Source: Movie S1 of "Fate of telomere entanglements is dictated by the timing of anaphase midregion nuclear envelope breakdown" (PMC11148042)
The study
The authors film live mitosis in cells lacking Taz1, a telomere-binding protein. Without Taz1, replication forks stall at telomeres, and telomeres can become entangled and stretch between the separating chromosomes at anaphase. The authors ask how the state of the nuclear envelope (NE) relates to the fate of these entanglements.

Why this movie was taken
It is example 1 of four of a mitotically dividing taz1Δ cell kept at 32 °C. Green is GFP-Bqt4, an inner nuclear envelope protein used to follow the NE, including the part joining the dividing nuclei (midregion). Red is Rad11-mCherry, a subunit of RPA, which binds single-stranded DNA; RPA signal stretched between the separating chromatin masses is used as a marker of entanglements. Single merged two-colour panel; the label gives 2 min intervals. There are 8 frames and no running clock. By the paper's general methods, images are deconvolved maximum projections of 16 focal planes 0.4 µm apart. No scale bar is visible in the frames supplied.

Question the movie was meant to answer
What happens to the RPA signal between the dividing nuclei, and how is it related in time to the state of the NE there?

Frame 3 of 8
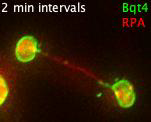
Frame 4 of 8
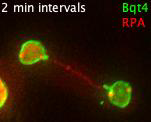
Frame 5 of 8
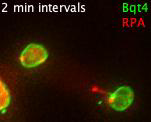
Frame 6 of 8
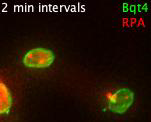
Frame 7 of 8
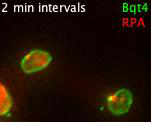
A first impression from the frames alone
Only one daughter loses diffuse RPA, and the loss starts while the DNA thread still joins both nuclei. Frames: the two daughters start about equal in RPA. After midregion Bqt4 is lost, the farther one dims steeply, to about 40% of its sister by frame 4, while its Bqt4 rim persists and bright rim foci remain. The thread ran into both stubs, so a DNA tether alone does not predict a one-sided loss. Inference: sealing is decided separately at each stub, and the DNA may jam closure on one side only. An alternative is that soluble RPA was titrated onto single-stranded DNA in the foci and thread, or exported.

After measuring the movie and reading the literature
One daughter nucleus abruptly loses its diffuse RPA
In one of four filmed dividing yeast cells whose two new nuclei were still joined by a DNA thread, one nucleus lost over half of its spread-out RPA within about two minutes while its sister dimmed far less, which would fit a leak on one side, but no test of leakage exists in these films.

The test that would decide the cause, a soluble NLS reporter in thread-bearing cells, is absent. What can be said concerns one cell of four.

Late in fission yeast mitosis the envelope of the bridge between the new nuclei breaks open. In cells without Taz1, a DNA thread coated with RPA can still cross the gap. The reader saw one daughter lose its diffuse RPA during this stage.

The observation holds. The nuclei start about equal (far/sister ratio 1.0-1.1). Bridge Bqt4 collapses over frames 1-3 (94, 25, 5). The ratio is 0.78-0.89 at frame 3, uncertain, and 0.36-0.42 at frame 4. Bqt4 itself stays nearly equal between sisters, and the thread still spans the gap at frame 4. The paper's separate RPA panel of this cell shows the same loss.

The RPA did not mainly move onto foci: the far nucleus's total, foci included, falls from 55k to 31k, its sister's from 63k to 54k, and the thread does not brighten. A one-sided leak is my best guess, about 50%. The cytoplasmic gain it predicts could not be established. That each stub seals separately, or that DNA jams one, is untested.

Several measurements speak against a general rule. All three other cells keep a thread after bridge Bqt4 is gone, and none shows a steep one-sided loss. Movie S3 has a weaker fall in one daughter at Bqt4 loss, but its sisters differed from the first frame. In S2 both nuclei dim. A further thread-bearing cell in Fig. S2d shows, by eye, no one-sided emptying. Figs 1b and S1c show unequal sisters early in anaphase in taz1-delta cells, so unequal RPA can arise without a hole; unequal chromatin binding is the strongest rival, about 25%. Export or failed import also remains.

The paper displays the event in Fig. 3a but neither describes nor plots it in the text read. Its NLS reporter scored midregion loss, and the example daughters stayed full, although such cells were not chosen for threads. Leakage from poorly maintained envelopes is known in mutants (PMC11253665). What is left as new is a single abrupt one-sided RPA loss beside a DNA thread, not found in a limited search. It is a modest lead: film an NLS reporter with RPA in thread-bearing cells and count how often one daughter empties.

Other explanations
(1) Unequal chromatin-bound or ssDNA-bound RPA, or cell-cycle state, about 25%. For: sister inequality exists without or before breakdown in Fig. 1b taz1-delta 19 C (by eye from 4-8 min) and Fig. S1c taz1-delta 32 C (small dark upper, large pale lower nucleus from 4-8 min), and S3 at frame 1. Against: here sisters start equal and change within about 2 min. (2) Titration onto foci/thread, about 8% as the main cause. For: foci brighten and the dim daughter carries them. Against: in-mask total including foci falls about 24k, focus gain about 1.8k, thread no gain; only 4 saturated pixels in L at frame 4. The later focus excess (10.9k, frame 6) coincides with thread collapse. (3) Export, failed import or degradation in one daughter, about 12%: not excluded. (4) Focus, bleaching, compression or display artefact, about 5%: green ratio steady; separate RPA panel in Fig. 3a shows it too.

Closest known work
Nearest opened: PMC11148042 (source) displays this cell in Fig. 3a and reports midregion breakdown with midregion leakage, but not one daughter emptying. PMC11253665 (opened, keyword passages): GFP-GST-NLS leaks from nuclei of lem2 shut-off cells with a Bqt4 domain deletion; same idea of failed envelope maintenance, but a mutant, scored per cell, no thread and no sister comparison. PMC11228871 (opened, keyword passages): companion genetic screens; nothing on sister leakage in the passages returned. Not opened, abstracts only: PMC13169360 (Alx1 at a mitotic envelope hole in S. pombe, ESCRT-dependent), PMC7139201 and PMC12889549 (envelope sealing in S. japonicus). Left as new: only the one-sided, abrupt RPA loss with a thread present, in one cell. Searches 27, 28, 31, 33-35 found no such report, but they cover openly licensed titles and abstracts only.

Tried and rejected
Cytoplasmic gain as proof of leak: red at offset 16 px rose 26 to 44 over frames 1-4, but there is no clear rise relative to the moving thread and the cell drifts. Neighbour cell as bleaching control: saturated. Clear late recovery: jitter range too wide. Strict repetition in S2-S4: failed. A pattern that the dimmer daughter carries the thread-end focus: noticed afterwards, effects small, S3 unequal from frame 1, and S4 blob-bearing nucleus is the brighter one at frames 1-4, so not kept as support.

